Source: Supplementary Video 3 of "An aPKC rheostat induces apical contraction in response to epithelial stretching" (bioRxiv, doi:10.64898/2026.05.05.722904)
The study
The authors use the follicle cells, the epithelium that surrounds the germline cyst (nurse cells and oocyte) in the Drosophila egg chamber. They reduce the activity of atypical protein kinase C (aPKC), a kinase of the apical domain, with drugs or an analogue-sensitive allele, and examine the effect on polarity proteins and on the cells.

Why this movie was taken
It follows Myosin in a living egg chamber cultured ex vivo after addition of 10 µM CRT90, an aPKC inhibitor. The egg chamber expresses Myosin regulatory light chain fused to GFP (MRLC-GFP, shown in greyscale), which reports where Myosin is; no mutant clones are mentioned. The apical side of the follicle cells faces the germline. Single panel, 1 frame per minute for 12 minutes (12 frames in the file). No clock is printed, and the delay between drug addition and the first frame is not given. Scale bar 10 µm.

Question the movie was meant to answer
Does the distribution of Myosin, or the shape of the follicle cells and egg chamber, change after the aPKC inhibitor is added, and if so where and when?

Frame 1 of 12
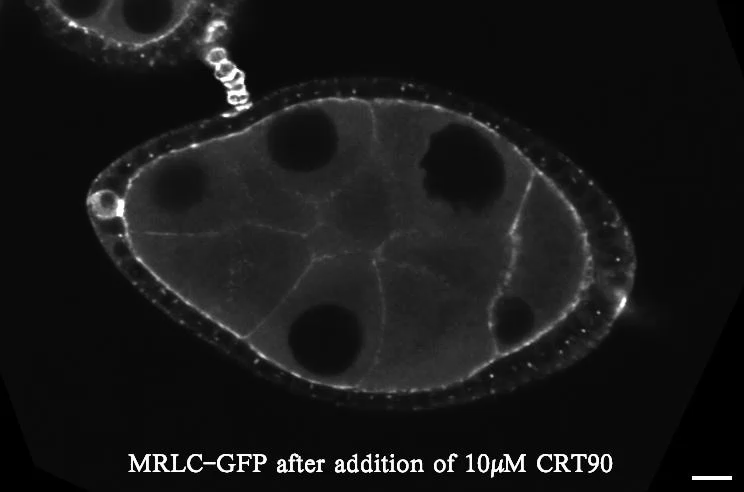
The egg chamber is a germline cyst wrapped in a single layer of follicle cells, whose apical surfaces press against the nurse cells and oocyte while their basal surfaces face outward. At the apical domain, aPKC works with partners such as Par-6 and keeps proteins such as Lgl off the apical cortex. Myosin II, reported by MRLC-GFP, pulls on cortical actin, and the apical pool helps the epithelium resist the growing germline. In this epithelium aPKC also restrains apical constriction by keeping Yurt off the apical domain (PMC8282337), so the inhibitor tests whether the Myosin balance depends on continuous kinase activity.

The chamber is in mid-oogenesis, probably around stage 7-8: the oocyte occupies the posterior end, with its nucleus at its anterior margin beside the nurse cells. The follicle epithelium is continuous, and its cells are about twice as tall around the oocyte as over the nurse cells. Myosin is polarised, forming a thin line at the follicle-germline interface that is granular behind the oocyte, with weaker basal signal and scattered puncta; the germline cortex may contribute to that line. Myosin is strongest in the stalk cells, in a presumed anterior polar cell, especially at its apical end, and along the outer face of one cell at the posterior pole, perhaps a posterior polar cell or a leftover stalk cell. The tissue looks intact and unconstricted, but drug is already present, so this is not necessarily an untreated baseline.

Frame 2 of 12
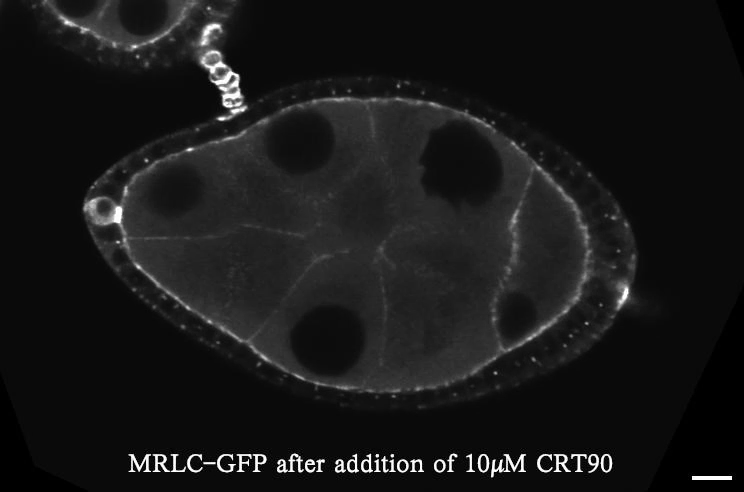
The follicle epithelium is still holding its shape, and its Myosin remains polarised one minute on. MRLC-GFP still forms a thin, almost continuous line where the follicle cells meet the germline, while the basal side keeps only weak signal and puncta. The intense patch at the apical end of the presumed anterior polar cell is also unchanged, and no follicle cells have visibly narrowed apically, buckled or separated from their neighbours. If aPKC is already inhibited, its loss has not yet shifted enough Myosin or tension to deform the tissue; alternatively, the drug may still be reaching its target.

The anterior tip moves slightly together with the stalk and neighbouring chamber, which points to drift rather than contraction. Some nurse-cell borders look fainter and slightly displaced, probably because a different optical plane of the cyst is in view, so this is not good evidence for Myosin loss from the germline cortex.

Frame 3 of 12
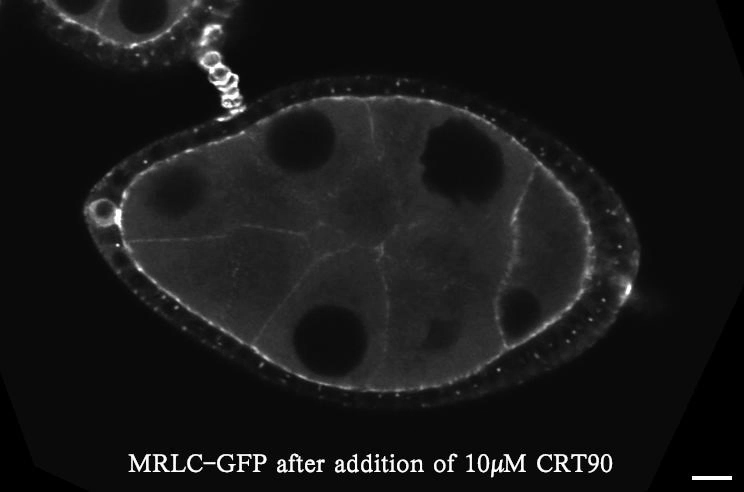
The follicle epithelium is still resisting the germline with its normal Myosin polarity, and there is no sustained response to the inhibitor yet. MRLC-GFP still marks the apical interface around the nurse cells and oocyte, with only weak signal and puncta on the basal side. The tall posterior cells keep their height and nothing pulls the interface inward, although the lateral borders carry so little Myosin that the width of a single apex cannot be read. The apical line looks lumpier in places behind the oocyte, where an early rise in contractile Myosin could begin, but its average strength there is within a few per cent of the previous two minutes, so there is no real gain.

A small change of plane could explain the lumps: another nurse-cell nucleus is just entering the section, while the anterior polar cell's apical patch looks smaller. The oocyte nucleus moves by less than a micrometre as the whole chamber turns by about a degree, so drift explains the shift better than contraction.

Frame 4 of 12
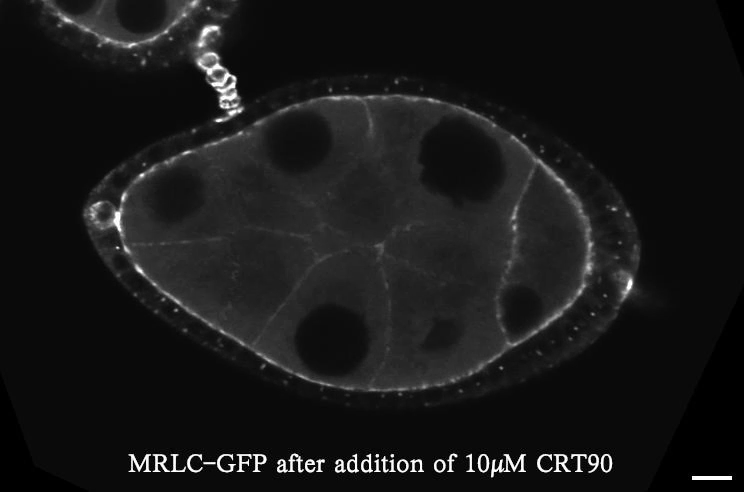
Three minutes into the movie, the follicle cells behind the oocyte may be starting to gather Myosin at their apices. MRLC-GFP in the apical line there is about 16% above its level over the first three frames, which had differed from one another by only a few per cent, and the increase is seen on both sides of the posterior pole. Over the nurse cells the line also gains a little, by less than 10%, and on the anterior flanks it forms short bright beads. An aPKC block that frees apical actomyosin would look like this, but one frame is too little to call a response. The chamber outline and the height of the layer do not change measurably, so any added tension is not yet deforming the tissue.

The section is also shifting a little: the nurse-cell nucleus near the oocyte is slightly larger, the anterior polar cell shows a more granular cortex instead of a clean ring, and the rounded outline of the bright posterior cell becomes clearer. Small changes in single cells therefore say little about Myosin recruitment.

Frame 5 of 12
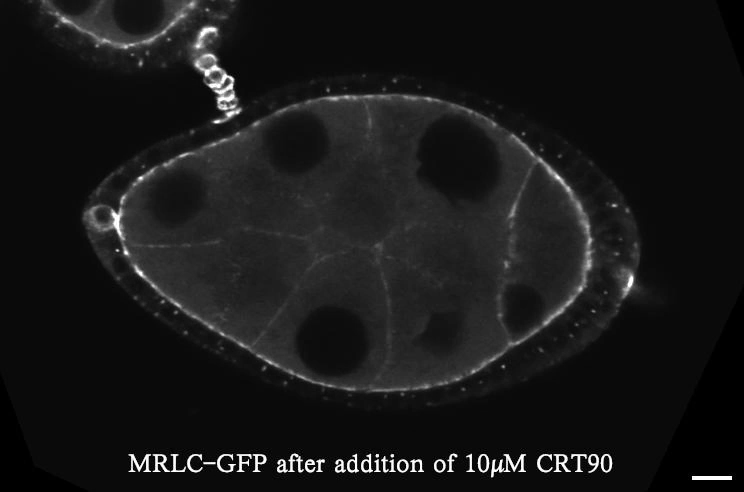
Myosin is now building up at the apices of the follicle cells behind the oocyte. MRLC-GFP in their apical line is about a third above its starting level, after a smaller rise a minute ago, and the gain is strongest on the side away from the oocyte nucleus, where separate grains begin to merge. If aPKC normally keeps apical actomyosin in check, this is what its loss should look like. The line over the nurse cells rises less, by about 10-15% from the start, and the anterior flanks stay beaded without becoming much brighter.

The weak basal and cytoplasmic Myosin of the follicle cells over the nurse cells has meanwhile fallen by a quarter to a third, while the germline cytoplasm has dimmed by only a few per cent. Myosin may therefore be moving from the rest of the cell to the apex, although a changed section could contribute. The interface stays smooth, with no indentation, so the extra pull is probably shared around the sheet and borne by the incompressible germline.

The anterior polar cell's apical Myosin extends a little further along the interface and its cortex again looks like a ring. The nurse-cell nucleus near the oocyte is larger, so the plane is still drifting.

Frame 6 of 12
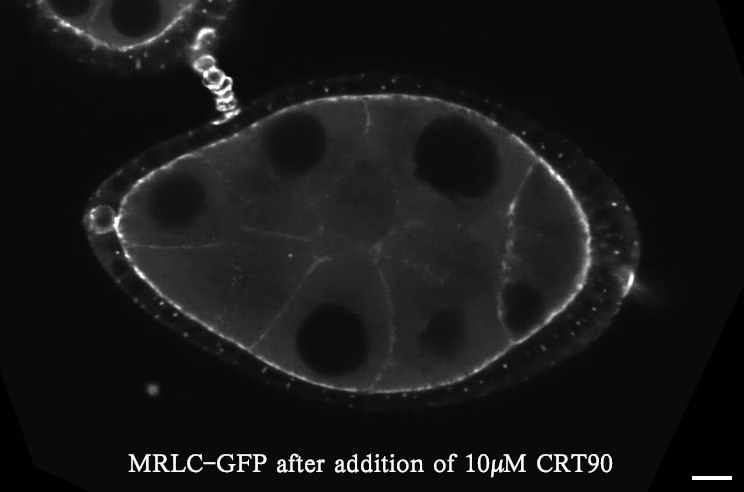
The posterior follicle cells keep adding apical Myosin at five minutes. MRLC-GFP behind the oocyte is nearly half as strong again as at the start, and on the side away from the oocyte nucleus the granular line has become an almost continuous band. Three successive increases make chance fluctuation unlikely and fit actomyosin released from restraint by aPKC. Over the nurse cells the line has risen by only about 15%, so the response is regional. The anterior flanks remain uneven but are becoming less beaded, which argues against contractile clusters growing there.

The interface still has no indentation, and the tall posterior cells change little in height. A sheet that tightens evenly around a full germline need not buckle, so this does not rule out higher tension.

The anterior polar cell keeps its strong apical Myosin, while a few spots now stand out on its opposite, outer side. The nurse-cell nucleus near the oocyte is larger again and some nurse-cell borders have faded, so a drifting section could explain those spots. It is a poorer explanation for the posterior gain, since the germline cytoplasm beside it has not brightened comparably.

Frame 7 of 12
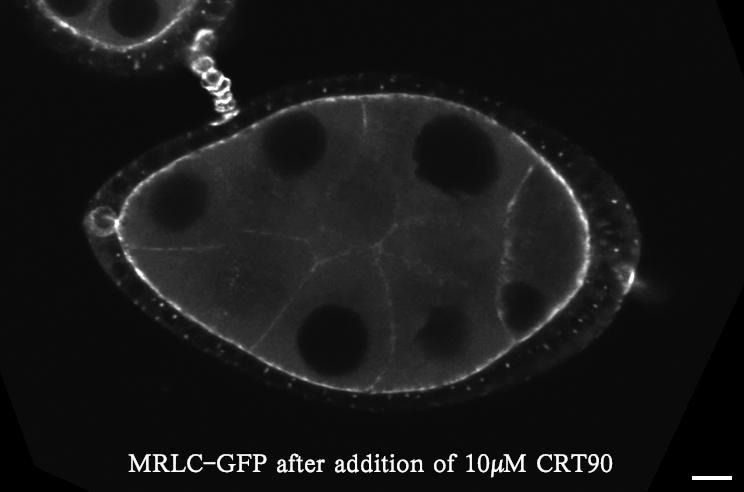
Apical Myosin behind the oocyte is still rising at six minutes, but more slowly. MRLC-GFP there is now about 55% above its starting level and forms a broad, continuous band, and the half of the posterior layer on the oocyte-nucleus side, which had lagged, is catching up. Along the stalk-facing anterior flank the apical line also brightens, by about 10% in this minute, and becomes more even, so Myosin is being added along the cortex there instead of in clusters. The opposite flank also loses its beading. The interface remains smooth and the layer unbroken.

The border between oocyte and nurse cells behaves differently: its Myosin has lost nearly half of its contrast since the first minutes, and it no longer reaches the follicle layer at one end. The germline cortex as a whole is therefore not gaining Myosin, which favours the follicle cells as the source of the posterior rise, although the oocyte's own posterior cortex cannot be excluded.

In the anterior polar cell, apical Myosin narrows to a compact spot, the outer puncta fade, and a faint line now runs inward from the spot, perhaps the border between two polar cells. A shifted plane may explain these polar-cell changes.

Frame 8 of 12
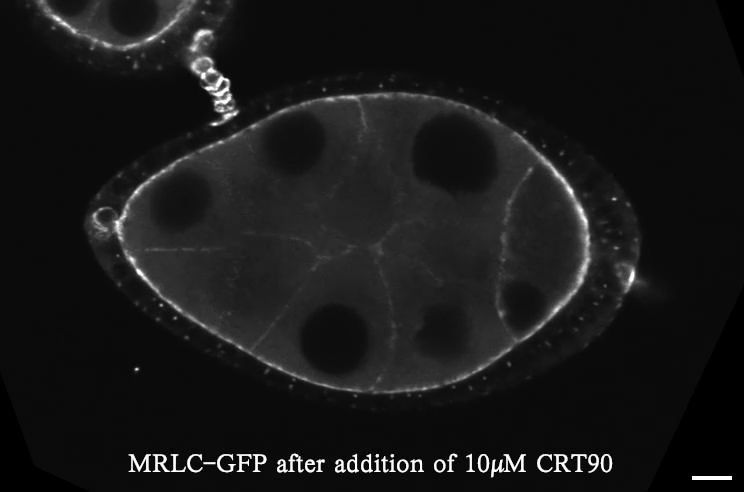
The posterior follicle cells now hold a strong, continuous apical Myosin band, and the build-up is slowing towards a plateau. MRLC-GFP behind the oocyte is about 60% above its starting level at seven minutes, only a few per cent more than a minute ago. The stalk-facing anterior flank keeps its recent gain and stays even, without new beads. Follicle cells over the middle of the chamber have stopped gaining, so the response remains strongest at the posterior pole. Since the third minute the germline has become about a micrometre shorter and a micrometre broader, a change close to the limit of measurement but in the direction expected if the sheet tightens mainly at the poles.

The anterior polar cell's cortex now appears as an open ring with a second, folded contour beside it, which strengthens the guess that two adjoining polar cells are being cut. Their apical Myosin spreads from a compact spot into a short stretch along the germline interface. Nurse-cell borders also change in length and continuity, so a shifted section could explain this; a real rearrangement of polar-cell Myosin remains possible but would need to persist.

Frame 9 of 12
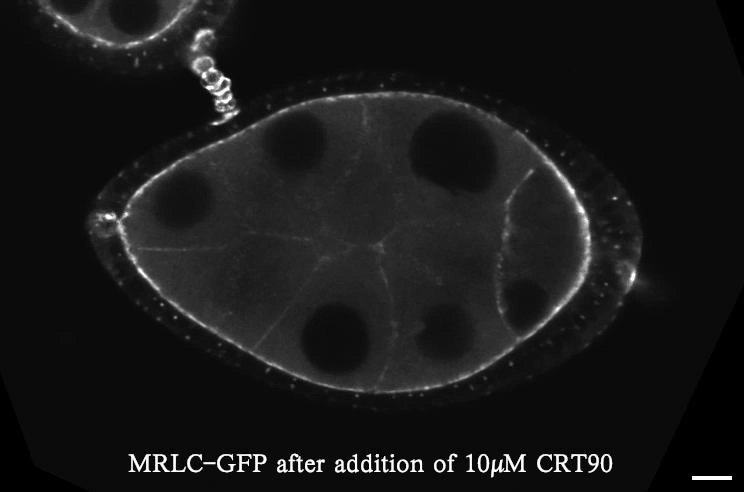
Apical Myosin in the posterior follicle cells has reached a plateau at eight minutes: MRLC-GFP behind the oocyte stays about 60% above its starting level and no longer rises. A new steady state between Myosin recruitment and loss would give this, as would a drug effect that is already complete. The stalk-facing anterior flank gains slightly more and remains even, now about a quarter above its early level. The interface is still smooth and the layer unbroken.

The clearest new change is in the anterior polar cells: the open ring and folded contour are replaced by a granular cortex with a few bright spots along one side of the cell near the germline, where the interface comes to a slightly sharper outward point. Myosin gathering and pulling near the polar-cell apex could produce this. However, the rounded posterior cell also loses its clear ring, so a shifted section is at least as likely. The short apical stretch seen earlier has not persisted, which weakens the case for a real Myosin rearrangement there; a point that deepens would strengthen it.

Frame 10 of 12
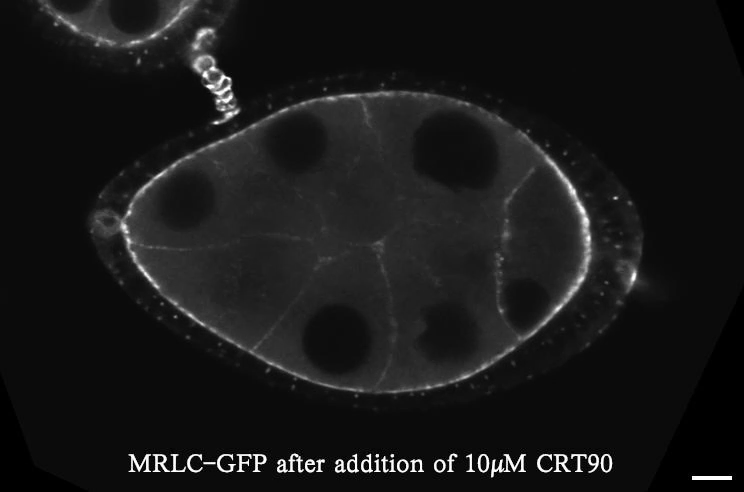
The follicle epithelium holds its raised apical Myosin at nine minutes, and its anterior end is beginning to move. MRLC-GFP behind the oocyte stays on its plateau, and the stalk-facing anterior flank remains about a quarter above its early level and even. The anterior face of the germline lies almost a micrometre closer to the oocyte than a minute ago, while the posterior end barely moves. The nearest nurse-cell nucleus shifts with it by about a micrometre, but nuclei further back move much less and the oocyte nucleus does not move. That gradient fits the front of the germline being pressed backward better than drift of the whole chamber, and the follicle layer at the anterior tip becomes slightly thicker. Tension in the anterior sheet could cause both, but they are small and seen in one section.

The anterior polar cells have lost the bright Myosin spots and now show a dim, granular body around a dark centre, probably a nucleus. A compact spot of Myosin remains where they meet the interface, but the outward point there has not deepened, so pulling by the polar-cell apices themselves is not supported.

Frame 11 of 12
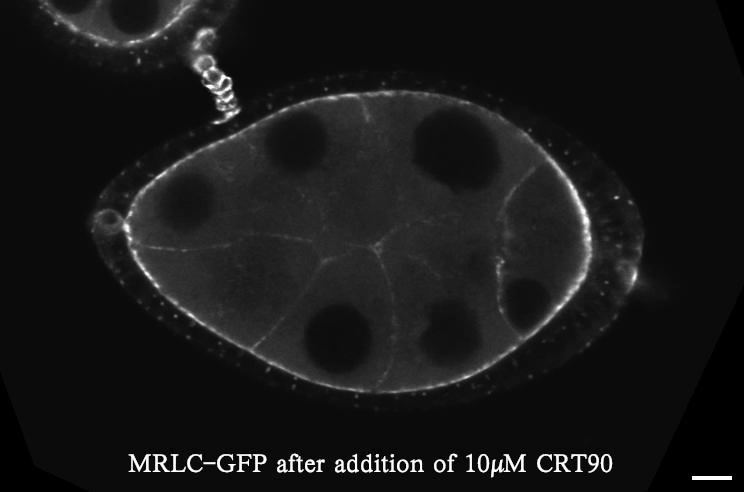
The follicle epithelium keeps its apical Myosin high at ten minutes while the germline slowly shortens. MRLC-GFP behind the oocyte remains on its plateau, and on the stalk-facing flank it changes by no more than a few per cent, so the raised level is being held. The anterior face of the germline has moved a further half to three-quarters of a micrometre toward the oocyte, the outer tip of the chamber follows by less, and the posterior end holds still. Two successive steps in the same direction, with a thickening anterior follicle layer, make a real shape change more likely: cells whose apices are drawn together should become taller. The single apices cannot be outlined, so this remains an inference.

The anterior polar cell again shows a smooth cortical ring around its dark centre, and its compact Myosin spot persists where it meets the germline. The interface beside it is not more pointed, so the spot is not a sign of stronger pulling by that cell. The nurse-cell nucleus near the oocyte keeps growing in the section, so the plane is still drifting slowly and could contribute to the shortening.

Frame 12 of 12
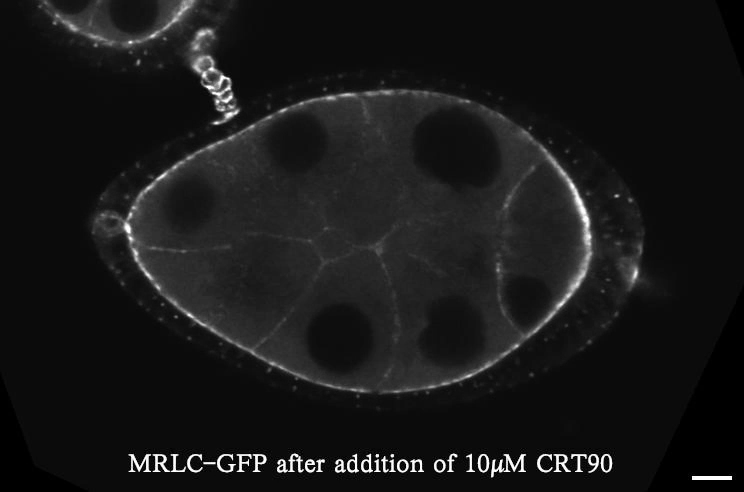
The follicle epithelium ends the movie with more apical Myosin than it began with, and most of the gain is behind the oocyte. After eleven minutes MRLC-GFP there is about 60% above its starting level, having held steady for the last four minutes, and what began as a granular line is a broad, smooth band. The basal and cytoplasmic signal of the follicle cells over the nurse cells has fallen by about half, far more than the germline cytoplasm has dimmed. The anterior face of the germline has edged a little further toward the oocyte, making about 2 µm over the last three minutes. The germline is now about 2.5 µm shorter than at its longest and about 2.5 µm broader than at the start. The polar-cell Myosin spot persists without sharpening the interface.

These changes fit what is known of this epithelium, where aPKC represses Yurt-driven apical constriction (PMC8282337). The layer has not torn or folded, perhaps because most cells tighten together around a germline that cannot be compressed. The movie has no readout of aPKC activity or of the width of single apices, so neither inhibition nor constriction is shown directly.

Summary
The follicle epithelium encloses the germline and carries its load partly through apical actomyosin, which aPKC is thought to restrain. MRLC-GFP shows Myosin already apical at the start, as a thin, granular line facing the germline with puncta and weaker signal basally. It changes little for two minutes. From 3 min, apical Myosin behind the oocyte rises, most steeply between 3 and 6 min, and then holds from about 7 min at roughly 60% above its starting level, with the grains merging into a broad band. The line over the middle nurse cells gains only about 15% and then eases slightly; the stalk-facing anterior flank rises by about a quarter, mostly after 5 min. Basal and cytoplasmic Myosin in the follicle cells over the nurse cells falls by about half, while the germline cytoplasm dims by only about 5%.

Shape changes are small and later. Between 3 and 11 min the germline shortens by about 2.5 µm, mostly because its anterior face moves toward the oocyte, and it broadens by about 2.5 µm over the whole movie. The posterior follicle layer becomes about 1 µm taller on average, up to 2 µm on the side away from the oocyte nucleus, and the layer at the anterior tip also thickens. The sheet does not tear or fold.

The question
Yes for Myosin, modestly for shape. After the inhibitor, Myosin becomes more strongly apical, first and most clearly in the follicle cells behind the oocyte from 3 min, and later on the anterior flank. Bleaching cannot explain one region brightening while others dim. The plane does drift slowly, because one nurse-cell nucleus enters the section and grows until the end, but the posterior rise stops at about 7 min while that drift continues, and the oocyte–nurse cell border loses Myosin over the same period. Focus alone is therefore a poor explanation, although the oocyte's posterior cortex may contribute to the band. Apical constriction is only inferred from the thicker layer and rounder germline, since lateral borders are too faint to measure single apices. Without an untreated control, a pre-drug frame or an aPKC readout, this movie alone cannot prove that inhibition is the cause. In another movie of this study, with the same dose of CRT90, the Myosin activator Rho kinase rises at the apex within 5–10 min in cells that have Yurt but not in yurt mutant cells, and aPKC is known to exclude Yurt from the apex (PMC8282337), so an aPKC–Yurt–Rho kinase route is the likeliest reading.

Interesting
1. The gain is regional. Behind the oocyte it is largest on the side away from the oocyte nucleus, where the peak signal nearly doubles, while the line just anterior to that stretch dims. Posterior cells may have more recruitable Myosin, or cells at the poles may be primed to contract: in earlier work, apical Myosin pulses stayed strong at the poles in stage 7–8 chambers (PMC5805408). Confidence is moderate for the regional difference and low for its cause. Volumetric imaging with vehicle and washout controls, plus regional laser ablation, would test it.

2. The oocyte–nurse cell border changes from fairly straight to bowed toward the nurse cells, and its Myosin contrast falls by nearly half, mostly by 6 min. Posterior follicle tension could be raising pressure in the oocyte, or the border could be losing its own tension. Confidence is low, because the section drifts. Tracking oocyte volume in 3D with a membrane marker and cutting the border would separate these.

3. The anterior polar cells' apical Myosin shrinks from a broad patch to a compact spot while their neighbours on the stalk-facing flank gain Myosin. Polar cells might respond differently to aPKC loss, or the section may simply leave them. Confidence is low. Fast z-stacks with a polar-cell marker, with and without inhibitor, would distinguish these.

